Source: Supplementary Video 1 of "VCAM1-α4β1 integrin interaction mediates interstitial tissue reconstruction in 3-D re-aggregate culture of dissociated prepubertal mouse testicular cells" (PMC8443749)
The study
The authors dissociate testes of prepubertal mice, let the cells re-aggregate in culture, and ask how CD34+ interstitial cells and Leydig cells come together, using function-blocking antibodies against integrins and VCAM1, and live imaging.

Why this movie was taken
It shows Leydig cells on their own, for comparison with movies in which CD34+ cells are added. GFP-positive Leydig cells were sorted from testes of 10- to 16-day-old Ad4BP-BAC-EGFP mice, which express EGFP (green) in both fetal and adult Leydig cells; the authors consider most of these to be adult-type. The cells were treated with control hamster and rat antibodies (label "Lyd+CtrlAb(ham,rat)"), warmed at 34 °C for 30 min and put on a collagen-coated glass-base dish. Single panel: GFP merged with bright field (grey), confocal, ×10 objective; maximum-intensity projection of sections every 2 µm through 20 µm. Images every 15 min for about 24 h by the printed clock. Scale bar about 104 µm.

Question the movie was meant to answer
How do Leydig cells cultured without CD34+ cells behave over a day, in arrangement, shape and GFP signal?

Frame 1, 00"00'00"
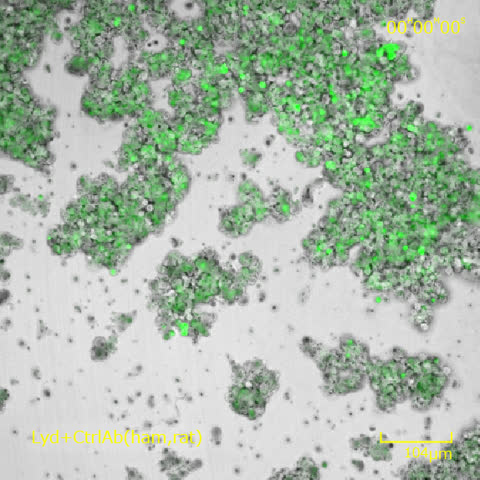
Leydig cells are the steroid-making cells of the testis interstitium: in the animal they sit in clusters between the seminiferous tubules, close to vessels, macrophages and CD34+ stromal cells, and turn cholesterol into androgens under LH. Ad4BP (SF-1/NR5A1) drives their steroidogenic genes, so EGFP from its BAC reports that identity, although a long-lived protein like EGFP follows changes in promoter activity only slowly. Here sorting has stripped away most of their neighbours and dissociation has broken their contacts. The control antibodies should block nothing, so the movie asks what Leydig cells do by themselves with each other and with collagen, which they can probably grip through integrins.

At the start the cells are already in contact but not yet organised. Rounded cells, roughly 10 µm across, lie in broad sheets and ragged islands with individual outlines still distinct, and none is clearly spread on the collagen. These clumps probably formed by settling and early sticking during the 30 min warm-up, so they are not evidence of active sorting. EGFP varies widely from cell to cell, with a few very bright ones; the dim cells may express less, lie deeper, or be damaged or contaminating cells. Whether these loose contacts tighten, or give way to spreading on collagen, is still open.

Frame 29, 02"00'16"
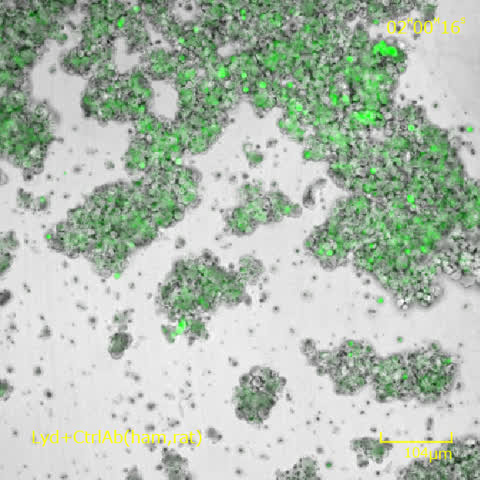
The Leydig cells are beginning to tighten their contacts with each other rather than spread onto the collagen, which starts to answer the question left open at the start. Over two hours, ragged islands draw in their lobes and gain smoother outlines: the large sheet pulls in the knob at its lower tip, a small two-lobed clump becomes one elongated body, and an isolated cluster loses its spur and rounds up. The change is gradual, and the islands remain roughly in place, so cells are mostly rearranging locally rather than migrating between islands.

Compaction like this usually reflects growing cell–cell adhesion together with actomyosin tension at the free surface, which minimises exposed edge. Cadherins are plausible here, but neither they nor tension is visible, and passive settling could contribute. Cells inside the islands still look rounded, with no obvious flat, spread cells at the margins. EGFP remains patchy, and its total is about a tenth lower than at the start, a drop too small to show altered Leydig identity.

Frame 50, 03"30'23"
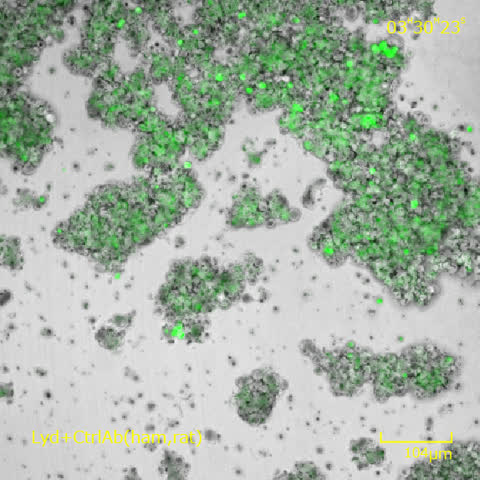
The Leydig cells keep drawing together, but now each mass seems to pull toward its own local centre, so compaction inside the islands starts to strain the links between them. The neck joining the upper sheet to the large oblong island thins as a cleft opens beside it, though it still holds, and notches deepen in the elongated lower chain and in the small central island. Meanwhile, the isolated cluster absorbs its paler upper lobe into a rounder body, and the gap within the sheet narrows. These shifts are gradual.

This pattern would fit cell–cell adhesion and cortical tension outcompeting both the grip on collagen and the weaker bridges. Tension is inferred, and poorly anchored islands could also settle or shift passively. Compaction is not uniform: one small clump becomes broader and looser, perhaps by turning over or partly flattening. Clear spreading is still absent. EGFP stays patchy but keeps declining slowly, to nearly a fifth below its starting total; cell overlap in projection, bleaching or real loss could each contribute.

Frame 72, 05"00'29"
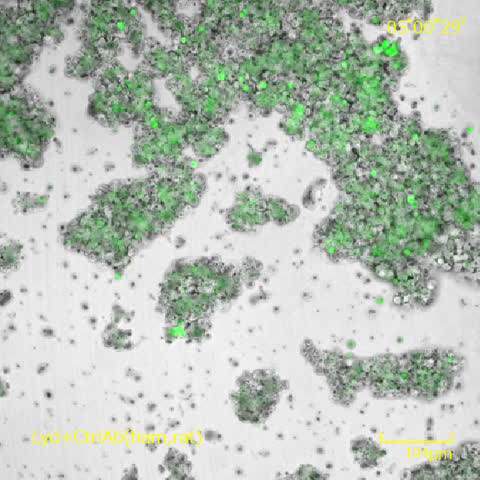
The Leydig cells continue to draw into tighter masses, and contraction now both heals and opens contacts. In the elongated lower chain, the right-hand lobes merge into a smoother bar, so the notches noted earlier did not lead to a split. Its upper edge withdraws and leaves a GFP-positive cell behind, evidence that some cells are only weakly tied to the group. The large oblong island pulls in its free end by roughly a cell diameter while its neck to the sheet still holds.

Within the upper sheet, narrow gaps open while cells on either side remain grouped. This fits cohesive patches pulling toward several local centres, probably through adhesion and cortical actomyosin tension, although settling or uneven anchorage could contribute. The small loose clump becomes more fragmented, which argues against flattening there. Rounded cells still predominate, without obvious spreading on collagen. GFP is fading steadily: even allowing for changes in image brightness, its total is now over a quarter below the start. Individual cells may be dimming or dying, but bleaching and cells stacking over one another would also lower it, so it does not show lost Leydig identity.

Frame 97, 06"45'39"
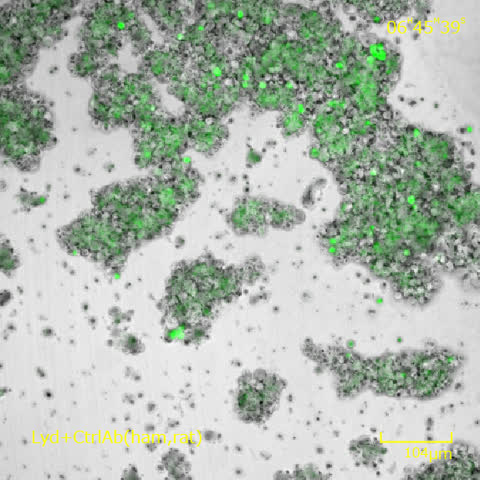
The Leydig cells keep tightening their contacts, and the large sheet is now partitioning into lobes without coming apart. At its right-hand margin a protruding knob is drawn in and a small internal gap closes. The junction between the upper arm and the lower mass narrows into a waist, where GFP-dim cells separate brighter patches. That fits neighbouring groups pulling toward separate centres, probably through adhesion and cortical tension. The dim band could reflect weaker reporter expression or cell depth rather than sorting by identity.

Where lobes are small, the same pull joins them: the central island fills the notch between its two lobes and becomes a smooth spindle. The loose clump noted as fragmenting has partly reversed course, with its lower cells gathering into a compact ball while the upper ones stay scattered, so that fragmentation was not simple cell loss. The oblong island's neck still holds, and its free end stops retracting, suggesting local resistance or anchorage. I see no clear spreading on collagen. GFP goes on falling: its total is down by about a third since the start, and the clearly positive share of the cell-covered area has dropped from 57% to 44%, which fits dim cells becoming more numerous or more visible between the bright patches.

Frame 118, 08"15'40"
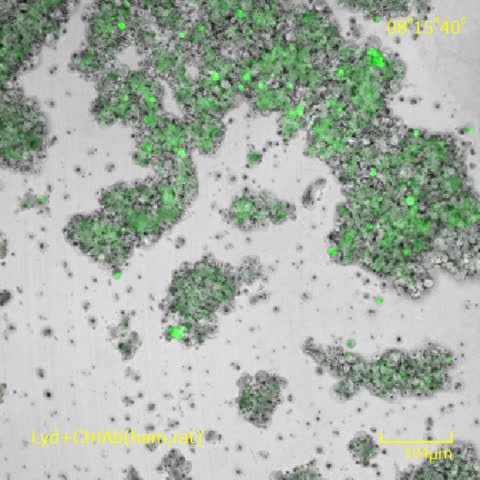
The Leydig cells' cohesive pull is now strong enough to bend a whole island while its link to the sheet survives. The oblong island draws in its free end by about a cell diameter or more, so its retraction had only paused rather than met a lasting anchor. Its connecting neck becomes a continuous, GFP-positive band with a smooth outer curve, while a notch deepens on the inner side. A tethered mass contracting against its attachment could produce this arc. Adhesion and cortical actomyosin tension remain the likely drivers, but uneven grip on collagen could also steer the bend.

Elsewhere, the large sheet pulls in its lower-left corner and basal knob, the left-hand island rounds off its lower tip, and the central island briefly hooks before shortening. Pale, swollen-looking spheres along a few margins, including the isolated cluster's rim, may be blebs or loosely held, possibly damaged cells; they are not spread cells. GFP still declines, though more slowly than in the first hours, and nothing in the pattern singles out a change of identity over bleaching, overlap or cell damage.

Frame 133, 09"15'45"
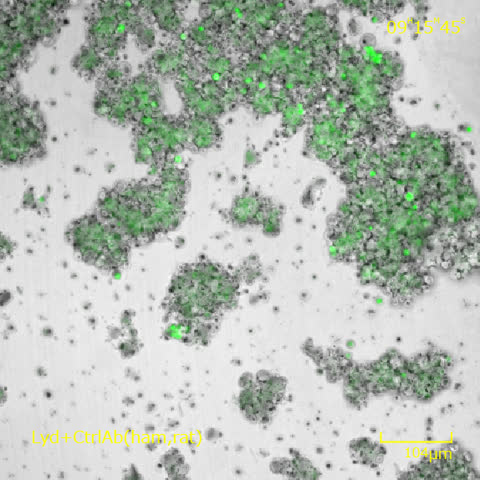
The Leydig cells' pull toward local centres is now overcoming the bridge that had survived so far. Over the hour the neck between the oblong island and the sheet narrows step by step. Its outer side then opens beside a very bright cell, leaving only a thin, mostly GFP-dim strand. The continuous band seen at 08"15'40" was therefore a stretched link rather than a lasting reinforcement. The island's upper end shortens into its own body while the sheet's lobe rounds up on the other side, as expected if cells on each side hold together more strongly than the few joining them. Contractile tension remains an inference; cell loss or weak anchorage at the neck could also contribute.

The same process widens the slit within the sheet into an open gap between rounding lobes, and the central island curls and shortens at one end. The pale spheres stay on the isolated cluster's rim, so they last longer than a typical bleb; swollen, loosely held or damaged cells are likelier. Collagen spreading is still not evident, and GFP slips only slightly over this hour.

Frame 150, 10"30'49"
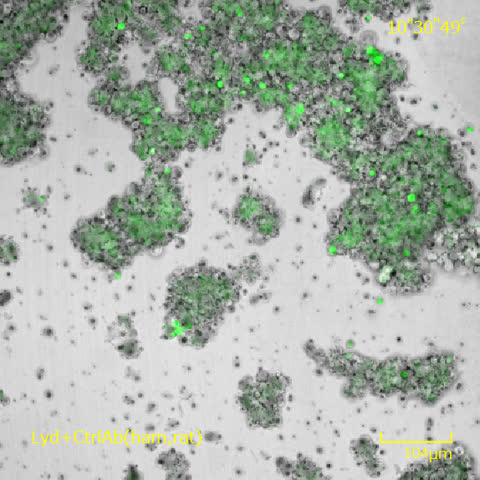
The Leydig cells on either side of the failing bridge now hold to their own groups more strongly than to each other, and the link is down to a few small cells with open collagen around them. The very bright neck cell is drawn down with the oblong island, while the sheet's lobe rounds up above it. I cannot tell whether a thin contact persists. The island's upper end broadens as it shortens and the cleft between its two lobes deepens, so it may be forming a new weak point.

The same pull heals small clumps. The central island stays hooked for most of the interval, then closes its notch into a compact oval within about 15 minutes. The lower chain evens into a smoother bar, and the large sheet draws up its basal knob by a cell diameter or more. The isolated cluster keeps its pale spheres at the upper rim while its body becomes squarer, so not every small mass rounds up. Adhesion plus cortical tension still fits best. Collagen spreading remains absent, and the GFP decline has become slow.

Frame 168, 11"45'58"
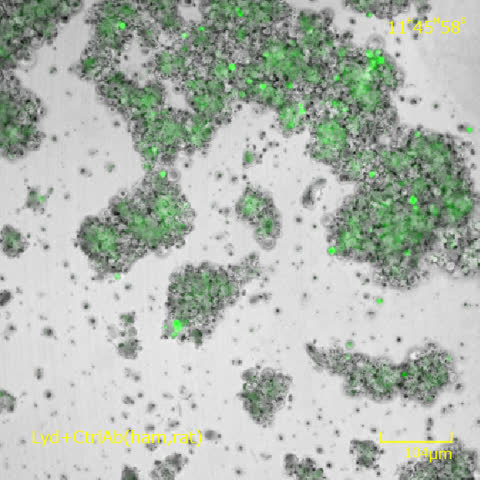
The Leydig cell islands now look like cohesive but restless masses: the pull that rounds them also keeps remodelling shapes that seemed settled. The lower chain, which had evened into a bar, pinches progressively from about 11"15', and its right-hand end rounds into a separate lobe still joined at a waist. The central island's notch reopens, leaving a bent, tapered body, so its compact oval was not a stable end state.

The bridge between oblong island and sheet has not failed as I expected. A few cells still span or nearly span it, and the sheet's lobe tapers toward them, consistent with a link under tension or one being re-formed. The cleft between the island's lobes deepens, then partly relaxes. The large sheet draws its basal knob up by a little under a cell diameter but does not absorb it, and a mostly dim dome still hangs from the margin. The upper sheet's internal gap shrinks late in the interval, reversing its widening.

Fluctuating cortical tension and contact turnover could explain this, though weak anchorage may contribute. Spreading remains absent, and GFP continues its slow decline.

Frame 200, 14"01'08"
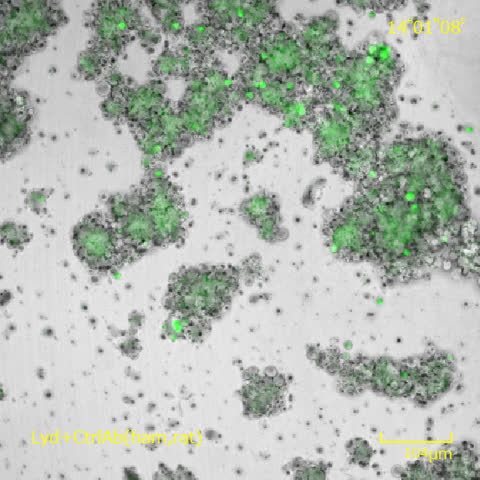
The Leydig cells are resolving from broad sheets into rounded lobes, each with a GFP-bright core and a rim of small, dim cells. This is clearest in the oblong island, where the free end rounds into a near-ball and the rest shows two more cores, and in the large sheet's lower-left corner. GFP 10–20 µm inside the margins has roughly halved since the start, while deeper zones have lost about a quarter to a third. The pattern therefore comes more from rims dimming than from cores brightening, and it is no sign of rising Ad4BP activity. Stronger cohesion among GFP-positive cells, with damaged or contaminating cells left at the edge, would explain it; so would cells at the edge losing their GFP, so this is not proof of sorting.

Between lobes the upper sheet keeps thinning: its internal gap reopens within the first 15 to 45 minutes and other gaps widen, so the late shrinkage I noted was temporary. The lower chain does the opposite: its waist fills early on the lower side, but the upper notch, which holds a pale sphere, closes only toward the end, when the separating lobe rejoins. The bridge to the oblong island still spans or nearly spans the gap, with bright cells facing each other across it. Spreading on collagen remains absent.

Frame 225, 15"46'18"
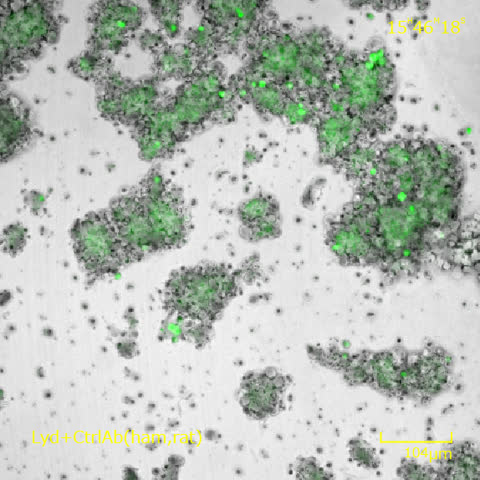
The Leydig cells keep condensing into separate masses, with the dim, loosely packed junctions giving way first. Where the upper sheet meets the large mass, a notch deepens gradually from the outer side while both margins round up, leaving a narrower, mostly GFP-dim neck. At the bridge to the oblong island, the sheet's lobe becomes blunt while the island's end tapers toward it; any remaining contact is now very slight. Stronger cohesion within groups than between them still fits both changes, with cortical tension inferred.

Small masses remodel fastest. The central island stays elongated until about 15"16', then shortens into a compact block by 15"46', still holding two GFP-bright regions, so compaction has not merged its cores. The isolated cluster also rounds up. However, the oblong island's free end becomes more angular, so the near-ball I described was not a stable state. The upper sheet's smaller gap narrows again while its larger one persists. Spreading on collagen remains absent, and GFP still slips by about a twentieth.

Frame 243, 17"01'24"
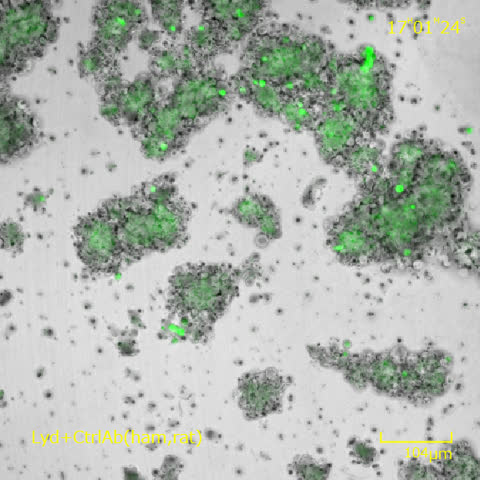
The Leydig cells' local pull now breaks one weak link and works deeper into another. The oblong island draws its tapered tip back into a blunter end, carrying a GFP-bright cell with it, and open collagen now separates it from the sheet's lobe. After hours of holding by a few cells, that bridge appears to have failed, although a very fine process could escape detection at ×10.

At the neck with the large mass, the outer notch becomes a deep cleft, mostly after 16"16'. A GFP-positive lobe beside it rounds up with the large mass, while the dim neck cells stay with the upper sheet. Cohesion within groups exceeding that between them still fits, with tension inferred; cell loss at the neck could help.

The central island bends again and narrows, so its compact block was transient. The pale sphere already on its rim, close to 20 µm across, rides round to the lower tip, so it is more likely a swollen cell or a persistent bleb than something newly shed. The lower chain evens its outline again. Spreading remains absent, and GFP declines only slightly.

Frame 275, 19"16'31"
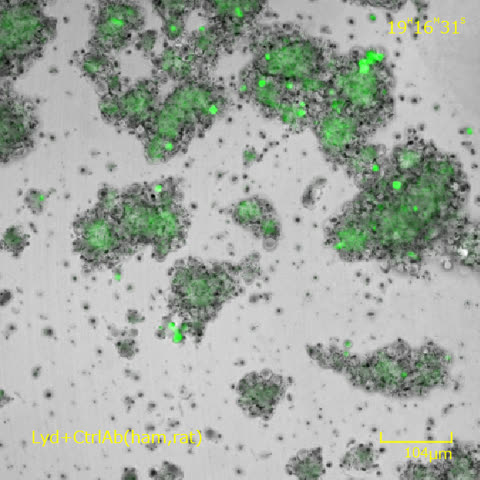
The Leydig cells' local pull now opens the upper sheet along its lower edge. Between its left arm and right-hand mass, a thin strip of dim cells beside an internal gap thins out mostly after about 18"01'. The arm then draws back, carrying its GFP-bright end cell inward by roughly one to two cell diameters, and the gap opens onto bare collagen. Above the gap a belt of mostly dim cells still joins the two sides, so the sheet is split along one edge rather than parted. The arm's GFP-positive regions form a more continuous curved core, as expected if cells shed weak contacts and reinforce contacts within their own group. Tension is inferred, and loss of strip cells could also contribute.

The break with the oblong island persists, but that island grows small lobes on its upper and lower edges, so release did not make it round up. The island below it pulls into a triangle, with an arm joining a neighbouring loose clump. The cleft at the large mass does not clearly advance. The central island narrows between its two cores and keeps its pale sphere. Spreading remains absent, and GFP slips only slightly.

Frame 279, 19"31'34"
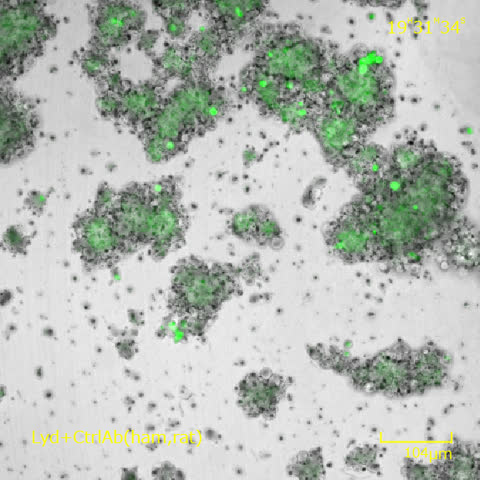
The central island is the main mover: within this one 15-minute step, its Leydig cells pull their hook into a short, nearly straight oval. The upper end drops by roughly a cell diameter, so the two GFP-positive cores now lie almost side by side. They are only slightly closer and still distinct, which suggests that the whole group pivoted and straightened rather than its cores merging. The narrowing I noted between them was therefore not the start of a split. The pale sphere travels with the end it sits on, so it is probably attached to those cells rather than drifting debris.

A shift this fast fits cohesive cells under cortical tension with little grip on collagen, though a weakly held island could also simply tip or slip. The large masses barely change: the neck holds beside its cleft and the opening at the upper sheet's lower edge stays open. Their greater size and more numerous contacts probably slow them. Spreading on collagen remains absent. GFP looks weaker only as the whole image brightens, so this step shows no biological change in the reporter.

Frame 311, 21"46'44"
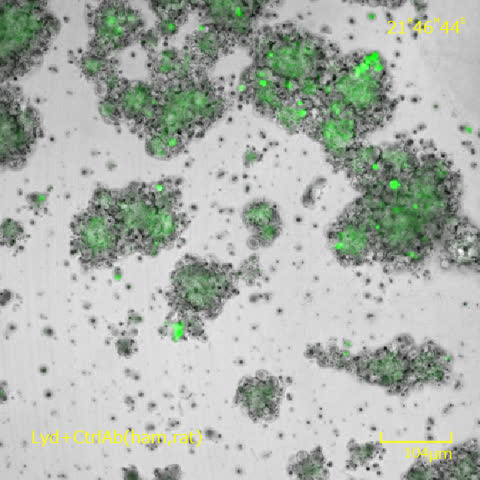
The Leydig cells keep rounding up within existing islands, and the small central one swings round as a unit. Its two GFP-positive cores turn from side by side to nearly one above the other, much of it by about 20"16'. They remain distinct, and the pale sphere rides round with its end, supporting attachment. The turn reverses the side-by-side pose I noted, so that was a passing position of a weakly anchored group.

The island that had formed a triangle draws in its side arm, leaving little or no link to the loose clump. The oblong island draws in its lower edge lobe, mostly after about 20"46', while the small lobe on its upper edge, with its own GFP-positive patch, persists. Cohesion with cortical tension could drive both retractions, though weak anchorage would help.

In the upper sheet's left arm, the lower tip rounds. Its very bright end cell shifts by about a cell diameter along the margin around 20"46' and is gone by 21"01'. That sequence favours detachment, but it may have lysed or left the imaged depth; abrupt loss of one cell does not suggest reporter shutdown. The neck to the large mass holds. Spreading remains absent, and GFP overall is nearly level.

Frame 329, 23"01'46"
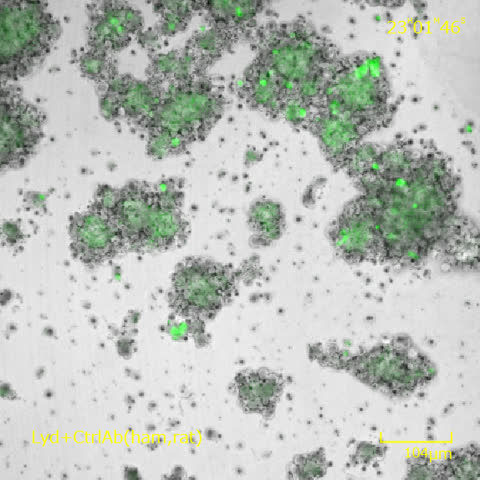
The Leydig cells in the lower chain finish fusing two lobes into one. The notch between them fills from about 22"16', and the far lobe is drawn inward by roughly two cell diameters, its GFP-positive tip cell coming with it. The mass becomes a spindle with one broad GFP-positive core, while the thin tail of mostly dim cells stays out. Strong cohesion in the body and weaker pull in the tail would explain this, with cortical tension inferred.

The central island does the same at small scale: its side notch closes, mostly in the last 15 minutes, and its two cores now nearly run together. Overlap in projection could exaggerate that, and its earlier compact shapes did not last.

The triangular island again reaches the loose clump through a few cells, so the link I thought lost was re-formed or never fully broken. At its lower margin, a bare slit widens between its body and a tuft of very bright cells, which now hangs on mainly by dim neighbours. The opening in the upper sheet and the neck to the large mass hold. Spreading remains absent, and GFP overall hardly changes.

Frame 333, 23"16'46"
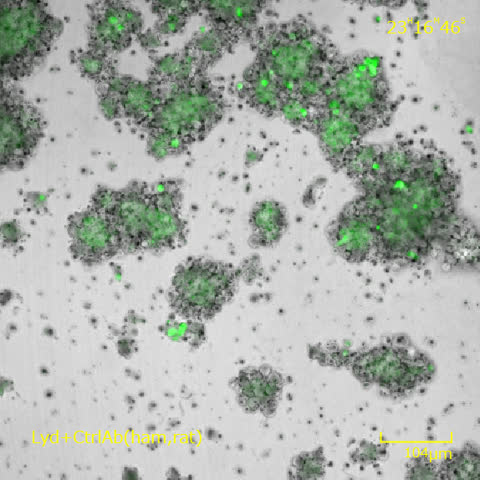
The Leydig cells make only small adjustments in this 15-minute step, so the larger masses are close to steady on this timescale. The clearest change is below the formerly triangular island. Its lower margin rounds and withdraws slightly, leaving a slimmer junction to the tuft below, while neither the very bright cells nor the dangling dim cells beside them move up with it. Cells of the main body pulling together more strongly than they hold the tuft would explain this, although loss of a few stalk cells could do the same.

The central island keeps its notch closed, with its GFP-positive regions now almost continuous, so its latest compaction has at least outlasted one interval. Pale spheres remain around the isolated cluster, consistent with swollen or loosely held, possibly damaged cells. The spindle keeps its dim tail, and the neck to the large mass holds. GFP looks stronger nearly everywhere as the background darkens, so this is probably an image-level shift rather than induction. Collagen spreading remains absent.

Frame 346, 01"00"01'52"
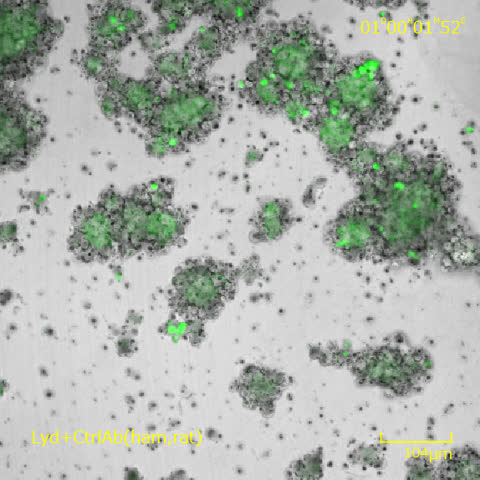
The Leydig cells are still remodelling after a day, so their masses are cohesive but not at rest. The oblong island's upper corner, with its very bright cell, draws in by roughly one cell diameter, mostly by 23"46', and becomes a small knob above a new side notch. Notches beside its other lobes also deepen. Local groups within one island therefore still seem to pull toward their own centres, with adhesion and cortical tension the probable drivers.

The central island loses its smooth oval rim as dim cells bulge to both sides, yet its GFP-positive cells form one narrow upright band. Its core has thus stayed joined while its margin shifted, though overlap in projection may help. The isolated cluster loses the pale spheres along its upper rim, by shedding, collapse or a change of focus, while a large one still hangs below.

The neck to the large mass and the opening in the upper sheet persist. Over the day, Leydig cells alone have made compact, separate or weakly linked masses, without obvious spreading on collagen. Their cover has shrunk by about a quarter and total GFP by about 60%, mostly in the first half-day and most strongly in the rims; cores remain clearly positive.

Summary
The Leydig cells held to each other more effectively than they spread on collagen, so loose sheets became compact masses. Cell–cell adhesion with cortical actomyosin tension would explain this, as in other cell aggregates (PMC10403547), though neither was imaged, and settling or weak anchorage could contribute. At 00"00'00" rounded cells lay in broad, ragged islands covering about half the field; by 01"00"01'52" they covered 38%. By 02"00'16" edges were smoothing, and by 06"45'39" the large sheet was forming lobes. At 14"01'08" many lobes had GFP-bright cores and rims of small, dim cells.

Pulling toward local centres opened weak links: the oblong island's bridge thinned from about 09"15'45" and had failed by 17"01'24", and the upper sheet opened along its lower edge mostly after 18"01', though dim cells still joined it above. Similar pull healed small masses, as when the lower chain became a spindle by 23"01'46". Many shapes reversed, and the central island repeatedly bent, turned and shortened. At 01"00"01'52" the masses were compact but still remodelling, and nearby islands had not gathered into one.

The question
Without added CD34+ cells, Leydig cells cluster and compact locally, but stay as several separate or weakly linked, multilobed masses. Cells remain mostly rounded, without obvious spreading. GFP persists in lobe cores but declines: its total falls by about 60% over the day, by a third in the first seven hours and very little after about 19 hours, and the clearly positive share of the cell-covered area drops from 57% to 31%. Rims lose more than half their signal. Edge-cell damage, cells stacking in a fixed imaging depth and bleaching could all contribute, so this does not show lost Leydig identity.

In the companion movie with CD34+ cells and the same control antibodies, total GFP falls about as much and dim rims also form, so neither needs the absence of CD34+ cells. The GFP-positive masses there end rounder, and GFP-negative cells spread between them. That movie is also more sparsely seeded, so CD34+ cells are not the only possible reason.

The movie answers clearly for arrangement and for the direction of GFP change, and partly for shape: ×10 could miss fine processes, and projection mixes thickness with expression. It cannot show what the blocked molecules contribute, and one densely seeded dish limits generality.

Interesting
First, GFP-bright cores acquire dim rims, clearest from 14"01'08", because rims dim while cores end near their starting level. This could mean adhesion-based sorting, or death or reporter loss at edges. The pattern is clear, its cause uncertain. Single-cell tracking with a nuclear label, a viability dye and deeper stacks would separate these.

Second, exceptionally bright cells do not join the common cores as a group: they lie inside masses, at junctions and at margins, with conspicuous groups on the upper sheet's right lobe and below one island all day. They may be high expressers, possibly fetal-type, or compact, damaged or autofluorescent cells. One moved along a margin and vanished by 21"01', so detachment is possible. Staining for fetal and adult Leydig markers, a death dye and spectral imaging would test this.

Third, neighbouring cores often stay distinct while islands bend; those of the central island and the lower chain nearly run together. Fusion may be slowed by weak contacts or dim cells between cores. My confidence is moderate. Cadherin blocking, blebbistatin, and pairing aggregates with and without dim cells would help.

